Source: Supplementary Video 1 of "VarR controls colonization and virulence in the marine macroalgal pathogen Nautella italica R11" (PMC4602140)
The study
The authors test whether a luxR-type regulatory gene, varR, affects how N. italica R11 interacts with D. pulchra. They compare wild-type bacteria, a varR knock-out and a complemented strain.

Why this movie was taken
It shows the wild-type condition of the infection assay. Laboratory-grown sporelings lacking chemical defences (furanones) were treated with antibiotics to remove surface bacteria, rinsed, inoculated with 10^6 CFU per ml of wild-type bacteria and kept at 24 °C with gentle shaking for 5 days. Single light-microscope view in colour; no fluorescent marker or stain is described for this assay. The movie has no informative caption, printed clock or scale bar. Frame interval is not stated, nor whether the focus was moved during filming, so changes between frames may reflect focus rather than time.

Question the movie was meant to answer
After incubation with wild-type bacteria, what do the algal cells and their pigmentation look like, and are bacteria visible on, between or inside them?

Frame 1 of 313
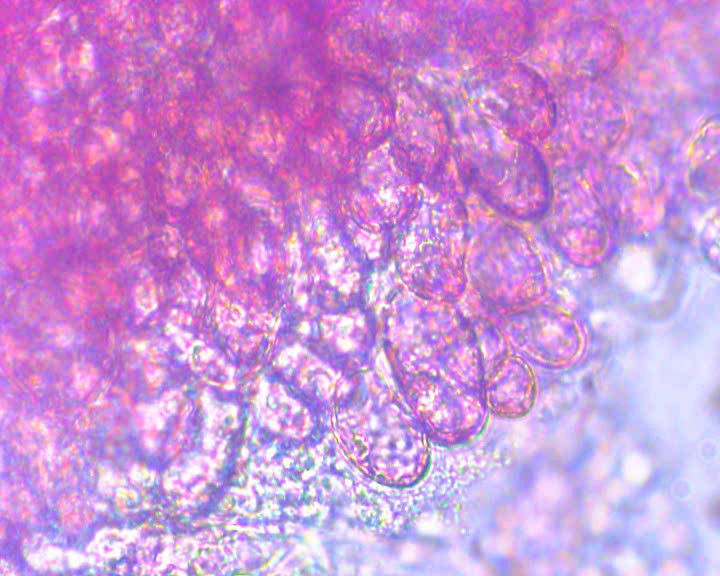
This is a young Delisea pulchra sporeling: walled red algal cells held together by a gelatinous polysaccharide matrix, with plastids carrying chlorophyll and phycobiliproteins, the pigments that harvest light and colour the thallus. In nature, the alga's gland cells store and release halogenated furanones, which limit bacterial colonisation and interfere with signalling through LuxR-type regulators. These sporelings lack that defence, and antibiotics had reduced their resident bacteria, so Nautella italica R11 met a largely open surface. R11 is known from other work to bleach furanone-deficient D. pulchra at about 24 °C. Here it carries intact varR, giving the reference against which the knock-out will be judged.

The tissue is uneven. Its thick interior still holds dense pigment, though stacked cell layers deepen the absorption there. Toward the margin, rounded and ovoid cells keep distinct walls, but several have patchy, granular contents with pale areas, and neighbouring cells deeper in look paler still. That fits local pigment loss, although thinner tissue or focus could contribute. Fine particles crowd the matrix just outside the lower marginal cells; they are probably bacteria, but could be debris or leaked cell contents. Grains inside the cells could equally be plastids or storage starch, so this frame cannot establish invasion.

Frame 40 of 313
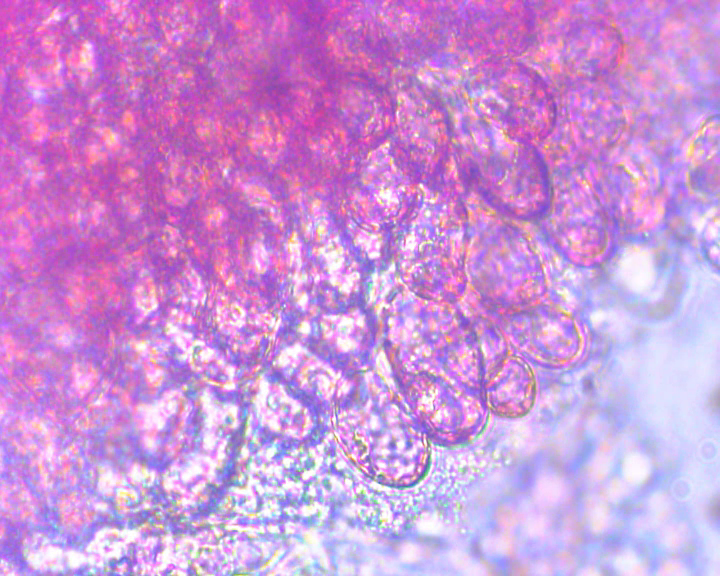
Small particles are rearranging within the outline of one pale, granular cell just inside the margin. Bright grains in its clear inner part change position frame by frame, while its wall, the neighbouring walls and the curved boundary of its denser, pigmented outer end stay put. A focus change is therefore an unlikely full explanation. A few bright grains also shift, more weakly, in the pigmented cell adjoining its inner end, so the pale cell is the clearest case but probably not the only one.

Such loose grains suggest fluid in which contents are no longer held firmly, as in a damaged or dying cell or inside a large vacuole. They could be bacteria in the cell lumen, or plastid fragments and starch grains jostled by Brownian motion. No grain follows a directed path, and particles lying above or below the cell would look similar, so invasion is now more plausible but unproven.

The surrounding cells keep their shape and pigment, and the particle crowd outside the margin shows no net movement. The patchy paleness was therefore established before filming, presumably during the 5-day incubation if infection caused it.

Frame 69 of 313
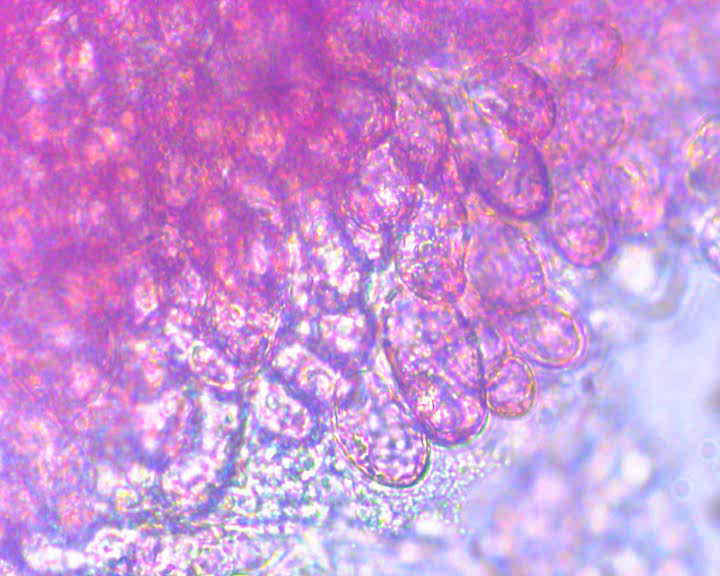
The pale cell just inside the margin still has loose contents. Small bright grains in its clear inner part shift among themselves without leaving the wall outline or building up in one direction, while the denser pigmented material remains at its outer end behind an unchanged curved boundary. That material is therefore not visibly breaking down further.

A bright grain in the elongated cell just outward of it now also wanders clearly, against fixed neighbouring granules and a fixed wall. Loose contents are thus shared by more than one cell.

The pattern suggests a fluid-filled space beside a retracted or displaced protoplast, although a large vacuole could look similar. Back-and-forth motion without a clear path fits Brownian jostling of organelle fragments or starch at least as well as swimming bacteria. R11 is motile in culture (PMC3230580), but no grain here makes a sustained run, so the case for living bacteria inside the cells has not strengthened.

Neighbouring cells keep their walls, shape and pigment, and the particles outside the margin remain in place, probably held in matrix or biofilm. No bleaching or cell rupture progresses over this interval.

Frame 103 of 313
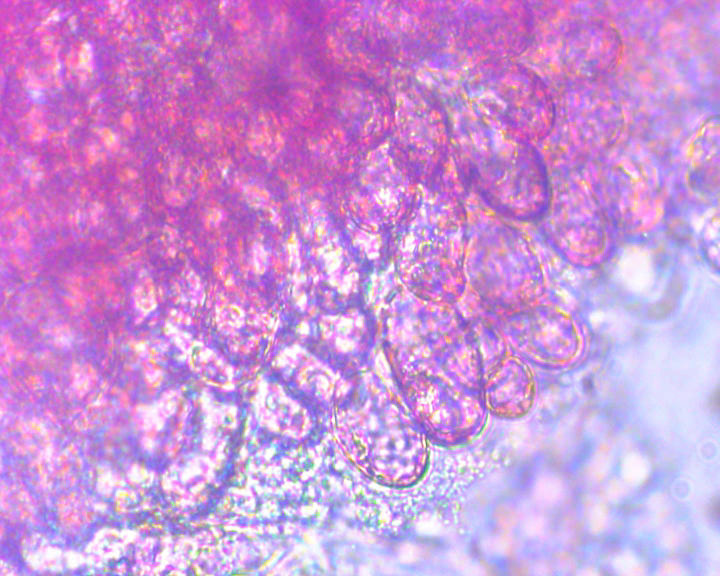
The pale cell just inside the margin has the most mobile contents, but it is not alone. Its bright grains keep changing arrangement in the clear inner part, while the pigmented material stays at the outer end. In the elongated cell outward of it, a bright grain well inside the wall keeps wandering, and grains shift more faintly in the pigmented cell adjoining the pale cell's inner end. The confinement of each movement within one wall outline makes it more likely that the grains lie in cell lumens rather than drifting above or below them. They neither settle nor stream along a track, so the fluid around them is probably thin, as expected if cytoplasm has broken down or the grains lie in large vacuoles.

The walls show no visible gap, and no particle crosses them. Bacteria could have entered earlier through a small breach, but the cells' own plastid or starch fragments would jostle in the same way. The ovoid cell against the outside particles keeps its coarse inclusions in place, and no further bleaching is visible.

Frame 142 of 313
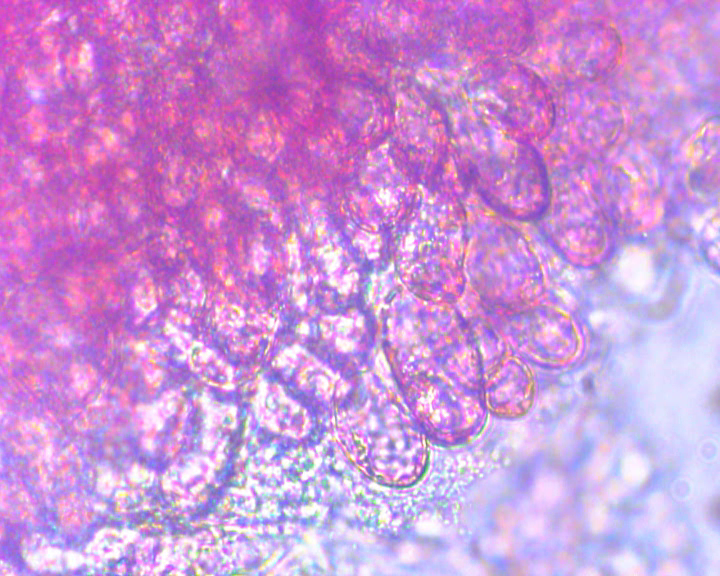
The sporeling holds a steady state in which several cells have loose contents. In the pale cell just inside the margin, small bright grains again swap positions in the clear inner part, with the pigmented material still at the outer end and no clear gain or loss of grains. Grains also shift in the elongated cell outward of it, in the pigmented cell adjoining its inner end, and along a bright curved inclusion in a well-pigmented marginal cell farther along the edge. Good pigmentation therefore does not rule out mobile contents, which makes ordinary vacuoles a more serious alternative to dead cytoplasm.

Such persistence does not require living bacteria, because thermal motion would keep micrometre-sized fragments jostling indefinitely in thin fluid. The ovoid cell next to the outside particles keeps its outline and coarse inclusions, so most of its contents are probably still held in cytoplasm. Each loosened cell behaves as a closed compartment, probably because its wall remains largely intact; in red algae generally, plugs also seal the pit connections between cells. The particles outside the margin show no net movement inward. This interval adds no evidence of bacterial entry or advancing bleaching.

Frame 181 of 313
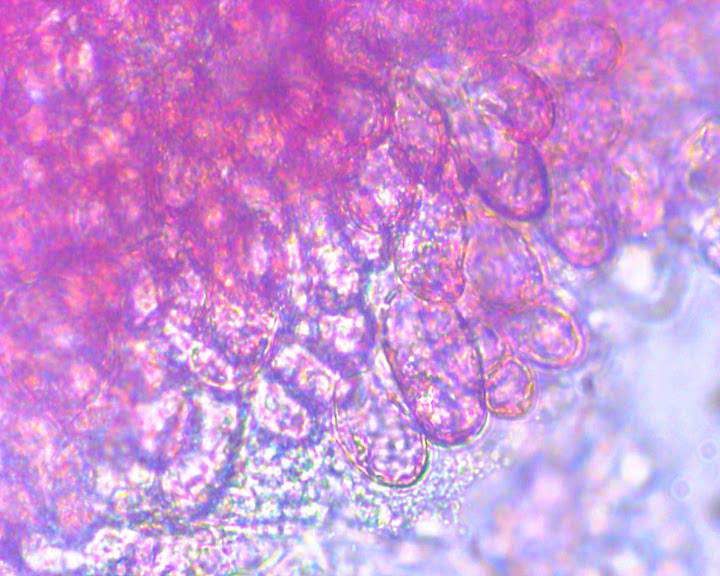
The pale cell just inside the margin keeps its loose contents in a confined, unsettled state. Small bright grains rearrange again within the clear inner part, neither thinning out nor packing together, and the pigmented material stays at the outer end. A rounder, larger body now jostles there beside a bright elongated one. Such a mixture of sizes is easier to explain with plastid pieces, starch or droplets than with bacteria alone. The grain population shows no clear rise, so bacterial multiplication inside the cell is not visible here, although the interval may be far too short to detect division.

In the elongated cell outward of it, a bright grain in the inner half wanders strongly, while that cell's wall, surrounding pigment and bright cluster near the outer end stay nearly fixed. Mobile grains lie in one part of this cell and held contents in another, so the fluid forms a pocket, through local cytoplasmic breakdown or within a vacuole. Neither cell visibly ruptures or loses pigment, and bacterial identity remains unresolved.

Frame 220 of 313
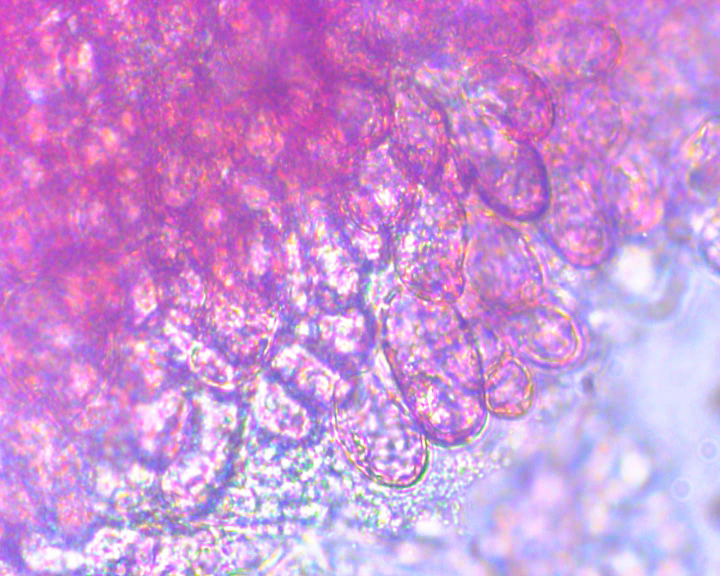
The elongated cell now shows mobile contents in two places: a bright grain in its inner half and another in the darker, clearer space beside the bright cluster at its outer end. The cluster, the curved edge next to it, the wall and the surrounding pigment stay nearly fixed. The cell is therefore not dissolving as a whole; separate fluid pockets lie among contents that are still held. Whether these pockets are vacuoles or broken-down cytoplasm remains open.

The pale cell's grains also keep rearranging in its clear inner part, with no clear rise in number. The large round body and the elongated one beside it jostle against each other without separating, as expected for particles in a small confined volume.

In the matrix where these two cells meet, a short, dark rod stays in place, as it has since frame 1. It could be a bacterium attached between the algal cells, but a wall fold or debris would look similar, and there is no scale to check its size. Nothing crosses a wall and pigmentation does not visibly change, so bacterial entry is still unproven.

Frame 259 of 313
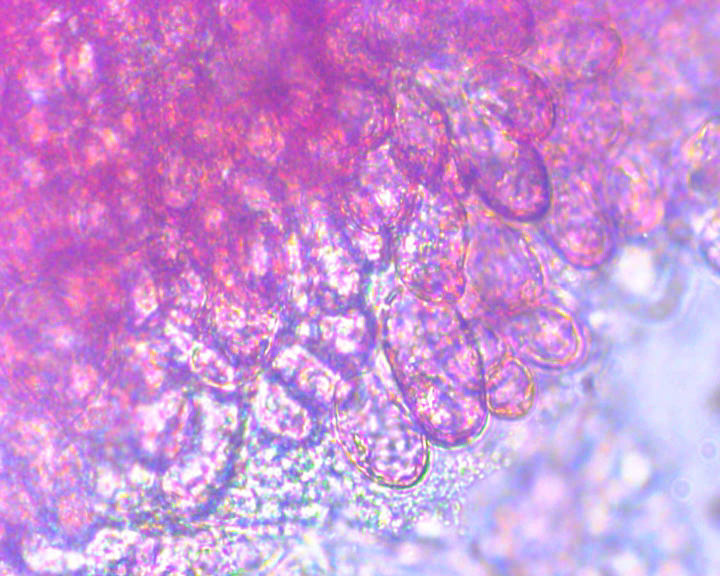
The loosened contents of the pale cell just inside the margin remain agitated but go nowhere: bright grains change places within the clear inner part, while the pigmented material stays at the outer end. In the elongated cell, grains still wander in the inner half and beside the bright cluster, but the cluster itself holds its form. The movement is reversible jostling, with no sign of progressive breakdown.

The coarse, rounded inclusions of the ovoid cell bordering the outside particle crowd hold their pattern, while cells farther from that crowd, including a well-pigmented one farther along the margin, contain moving grains. Closeness to those particles therefore does not predict which cells have mobile contents, which gives no support to simple spread inward from this crowd, though earlier entry elsewhere remains possible. The dark rod between the pale and elongated cells also stays put, so it is attached or embedded if it is a bacterium. No further bleaching, rupture or wall crossing is visible.

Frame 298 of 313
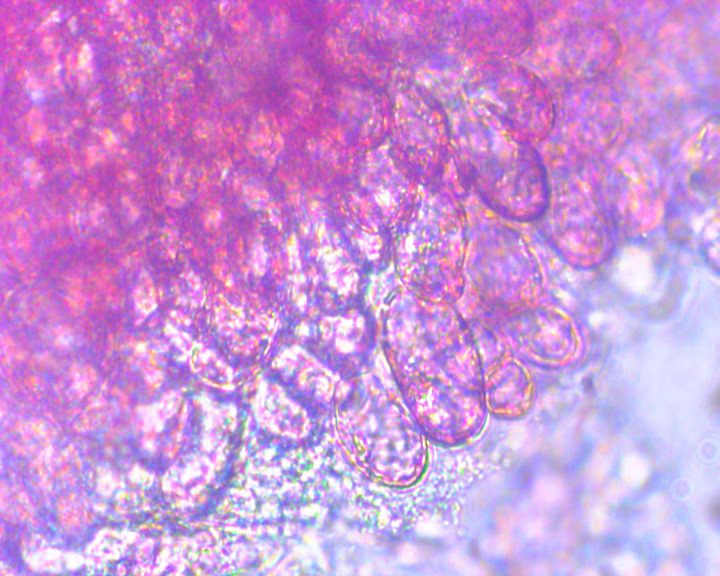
The cells with loose contents keep them to nearly the end of the movie, and the sporeling shows no new damage. In the pale cell just inside the margin, small bright grains still change places in the clear inner part, with no clear rise in number. In the elongated cell, a bright grain beside the outer cluster wanders through a visible arc and back toward its starting area, while the cluster holds. Walls stay unbroken and rounded, but a stiff red algal wall can keep its shape after the protoplast dies, so shape alone does not show that these cells are alive.

In other work at elevated temperature, R11 penetrated the epidermal layer and entered furanone-depleted D. pulchra cells without visible wall destruction, and motile cells were reported inside bleached algal cells (PMC3230580). Bacteria inside these cells are therefore a reasonable guess, and intact walls do not argue against it. Here, however, no grain makes a directed run or crosses a wall, and the dark rod does not move. The movie fits patchy pigment with possible bacterial occupation, but large vacuoles could explain some of the loose contents. Confirmation would need labelled bacteria, and linking any damage to varR needs the knock-out and uninoculated controls.

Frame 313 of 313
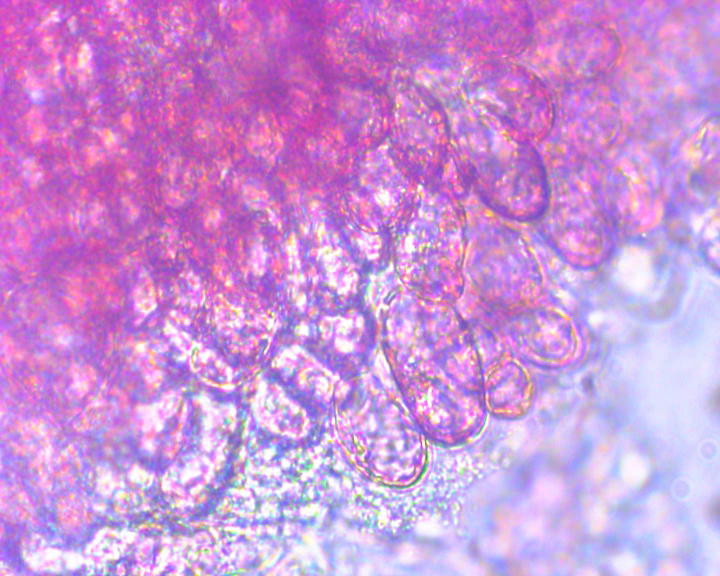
The sporeling ends as it began, with no visible spread of pigment loss or cell breakdown. In the pale cell just inside the margin, small bright grains still reshuffle in the clear inner part and the pigmented material stays at the outer end. Grains also keep moving in the elongated cell, in its inner half and beside the bright cluster, and along the curved inclusion of the well-pigmented marginal cell. This remains local jostling in fluid, with no sustained run that would favour swimming bacteria over Brownian motion. The cluster itself, the dark rod, the ovoid cell's coarse inclusions and the particle crowd outside hold their places.

Without a view before inoculation, the movie shows patchy pigment and loosened contents but not how they arose, and large vacuoles could explain some of this. Likewise, the walls show no resolvable gap, but a bacterium-sized breach could be missed. Bacteria are therefore plausible outside, between and inside the cells, but none is identified with certainty.

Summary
The sporeling is a stack of walled red algal cells in a polysaccharide matrix, coloured by pigments in their plastids. Lacking furanones, and with few resident bacteria left, it offered R11 a weakly defended surface. From frame 1, pigment is patchy: dense in the thick interior, paler in some cells near the margin, with a crowd of fine particles in the matrix outside the lower marginal cells.

What changes is inside the cells. From frame 1 to 313, bright grains in one pale cell keep changing places in its clear inner part, while pigmented material stays at its outer end. Grains also move in the elongated cell outward of it (clear by frame 69, at two sites by frame 220), and more weakly in at least two well-pigmented cells: one adjoining the pale cell's inner end and one farther along the margin. The grains wander like a random walk, typically about half a grain width in 16 frames, while the ovoid cell's inclusions and most outside particles stay put. This implies fluid pockets, from broken-down cytoplasm or vacuoles. Grain number does not rise, pigment does not fade further, no cell ruptures and no particle is seen crossing a wall. Walls sharpen slightly toward frame 142 and soften again by about frame 220, so focus drifted a little. Real elapsed time is unknown.

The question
The movie answers it partly. The algal cells mostly keep rounded walls, but their pigment is uneven and several have pale, granular contents (frames 1 and 313). That fits bleaching, although tissue thickness also affects colour and no uninfected control is shown here. Outside the cells, the stationary particle crowd is probably bacterial. Between cells, one fixed dark rod, visible from frame 1, is a possible bacterium. Inside, mobile grains in several cells could be bacteria: R11 is known to enter furanone-depleted D. pulchra cells without visible wall destruction, with motile cells reported inside (PMC3230580). Brownian motion of algal fragments fits the random wandering equally well. Invasion is plausible, not proven, and varR's role needs the other strains.

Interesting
1. Mobile grains occur in several cells, while the ovoid cell pressed against the outside particles keeps its coarse inclusions fixed. Susceptibility may differ between cells, or entry may follow local breaches. Two companion movies of the study, whose conditions are not stated here, differ strongly: one shows almost no movement inside cells, the other shows it in many. Mobile grains are therefore not seen in every sporeling. I am fairly sure of the motion, unsure of its cause. Labelled R11 in confocal stacks, plus grain tracking in live, fixed and uninoculated sporelings, would separate swimming bacteria from jostled fragments.

2. Cells with mobile grains retain pigment, some of them strongly, so loosened contents and pigment loss may be separate steps, or these cells may be alive with large vacuoles. Confidence is low to moderate. A membrane-exclusion dye combined with chlorophyll and phycobiliprotein autofluorescence, followed over the five days, would test this.

3. The particles outside the margin hold their places, suggesting they are embedded in biofilm or algal matrix. I am fairly confident they are held, less so that they are bacteria. R11-specific FISH with a polysaccharide-binding lectin, compared between wild type, varR knock-out and complemented strain, would test both identity and varR dependence.

